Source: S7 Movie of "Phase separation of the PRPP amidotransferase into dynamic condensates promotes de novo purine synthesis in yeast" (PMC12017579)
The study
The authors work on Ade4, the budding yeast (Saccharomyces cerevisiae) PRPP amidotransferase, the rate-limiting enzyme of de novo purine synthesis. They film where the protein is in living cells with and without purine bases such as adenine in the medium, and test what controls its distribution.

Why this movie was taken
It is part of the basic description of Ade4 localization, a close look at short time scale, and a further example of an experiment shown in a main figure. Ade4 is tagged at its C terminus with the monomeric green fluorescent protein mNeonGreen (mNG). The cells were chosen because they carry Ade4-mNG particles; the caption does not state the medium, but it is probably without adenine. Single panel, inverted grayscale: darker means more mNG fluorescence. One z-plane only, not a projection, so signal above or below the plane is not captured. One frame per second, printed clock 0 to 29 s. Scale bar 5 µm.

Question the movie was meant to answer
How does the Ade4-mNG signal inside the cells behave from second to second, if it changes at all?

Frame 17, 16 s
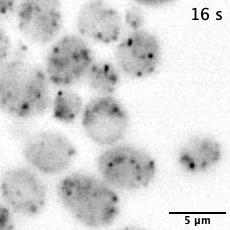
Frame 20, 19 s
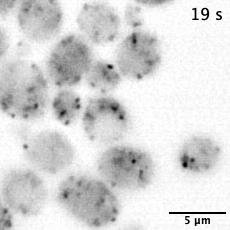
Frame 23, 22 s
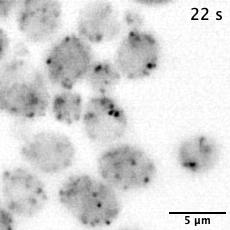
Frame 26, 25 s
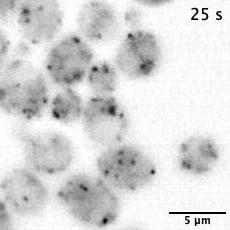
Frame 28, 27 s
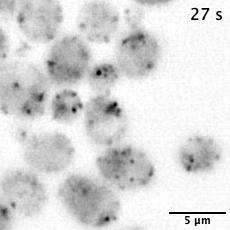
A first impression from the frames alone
A minority of Ade4 particles are nearly immobile beside mobile ones. Seen: one interior particle stays within about 0.3 µm for 13 s while neighbouring spots rearrange every second. A fainter spot in the same cell keeps its place in nearly every frame from the start. Known: a freely diffusing particle tends to leave both its site and the focal plane over such a time. Inference: some Ade4 assemblies are tethered or trapped, for example on an organelle, or they are a different kind of body from the mobile ones. A very large particle that diffuses slowly is another possibility, but this one is not the brightest in the field.

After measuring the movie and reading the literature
Two Ade4 spots stay put among moving ones
In a film of yeast cells where most clusters of a purine-making enzyme change place or leave focus within seconds, two spots in one cell hold their position to about a tenth of a micrometre, one for about 15 seconds and one for about 30, for a reason that the film cannot show.

Ade4, the enzyme that opens purine synthesis, gathers into small particles when yeast lack adenine. The paper says they move freely and pass through focus within seconds. For most spots that is right: the chance of a spot near the same place is only 12-26% after one second and near the chance level after three.

Two spots, both in one of 12 segmented cell regions, differ. The brighter one is in place in every frame 17-30, with an rms radius of 0.10 µm, and gives the longest track in the field, 15 frames. Random placement never gave a run above 5. The fainter is found in all 30 frames and moves little more than localization error, though at a strict threshold it is detected in only 7. Drift is under 0.6 px. The observation is confirmed, for two spots in one cell. It does not measure how common they are.

What holds them is untested. There is no organelle marker, no untagged strain and no fast z-stack in the movies. In a simple two-dimensional simulation, free diffusion at 0.005 µm²/s or faster seldom keeps a particle so confined. Size alone is a poor account, since the brighter spot is near the 71st brightness percentile; yet brighter spots do persist slightly more at one second. The site is mostly empty at a strict criterion before frame 16, but bright maxima lie close to it in 6 of 15 early frames. Capture therefore cannot be told from refocusing.

Support elsewhere is thin. S5 has one bright fixed spot over a mother cell, in 11 of 12 two-minute frames. It is unusually bright, and the same movie has a fixed speck outside the cells, so it may be another body. S6, also without adenine, has no clear case. S4 and S3 have none. None of these can test seconds. The paper's Fig 1I/K contains one particle that is still for its last five seconds, marked but not discussed; S1D-F shows none that I could make out.

The nearest opened paper finds DCP1A condensates held by the ER in stressed human cells, and unbound particles in fission yeast already differ 400-fold in diffusivity. What is left as new is small: two still Ade4-mNG spots beside mobile ones. My reading is docking, about 45%; passive trapping 25%; a different body 25%; size or artefact 5%. Fast volumetric tracking with ER, vacuole and nuclear markers, and an untagged strain, would decide.

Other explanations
(1) Passive trapping in a viscous or narrow pocket, no tether: about 0.25. For: GEM diffusivity spans 400-fold in fission yeast, fitted better by viscosity differences than by two states (PMC10027447). Against: other spots move in the same cell. (2) A different body, such as an aggregate, autofluorescent granule or nearby debris: about 0.25, mainly for the faint spot, present in all frames. For: S5 has a fixed fluorescent speck outside cells; no untagged control. Against: no bright fixed site remains in S4 after adenine or in S3, but display scale differs and cells are few. (3) Size-dependent slow diffusion: about 0.03. Against: the brighter S7 spot is near the 71st brightness percentile, and the brightest class is not more persistent at 3 s (0.092 against chance 0.069). For: at 1 s brighter classes do persist more (0.21-0.26 against 0.12), and the S5 spot is unusually bright (about 100-120 against a 99.9th pixel percentile of 59). (4) Chance succession, camera or registration artefact: about 0.02.

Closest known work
Nearest: PMC12262303 (opened, passages): DCP1A condensates in hyperosmotically stressed human cells are almost all immobile through ER attachment. Same: condensates held in place. Differs: protein, organism, stress, and immobility is the rule there. PMC10027447 (opened, passages): 400-fold spread of 40-nm particle diffusivity in fission yeast; inert particles, sub-second tracks. PMC10541124 (opened, passages): synthetic condensates in budding yeast show confined motion, lessened by ATP-dependent activity. PMC12017579 (source, opened): one still particle plotted without comment. PMC10088059 (abstract only): ER contacts and membraneless organelles. Left as new: only that 2 Ade4-mNG spots in one cell stay still for 15-30 s beside mobile ones; 9 searches found no paper on this for Ade4/PPAT.

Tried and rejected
Drift, repeated frames: not responsible. Joint motion of the two spots: steps not positively correlated (-0.26, -0.28), but both are near localization error, so this says little. Brightness as cause: not supported at 3 s, weakly positive at 1 s. Field-wide frame shuffle: uninformative for a spot that is always present; random placement used instead. Capture at frame 16: withdrawn as a claim, because early maxima occur close to the site. Fixed sites in S6 and in S4 before adenine: none clear of crowding. The S5 speck outside cells shows that the method finds fixed objects and that debris occurs.

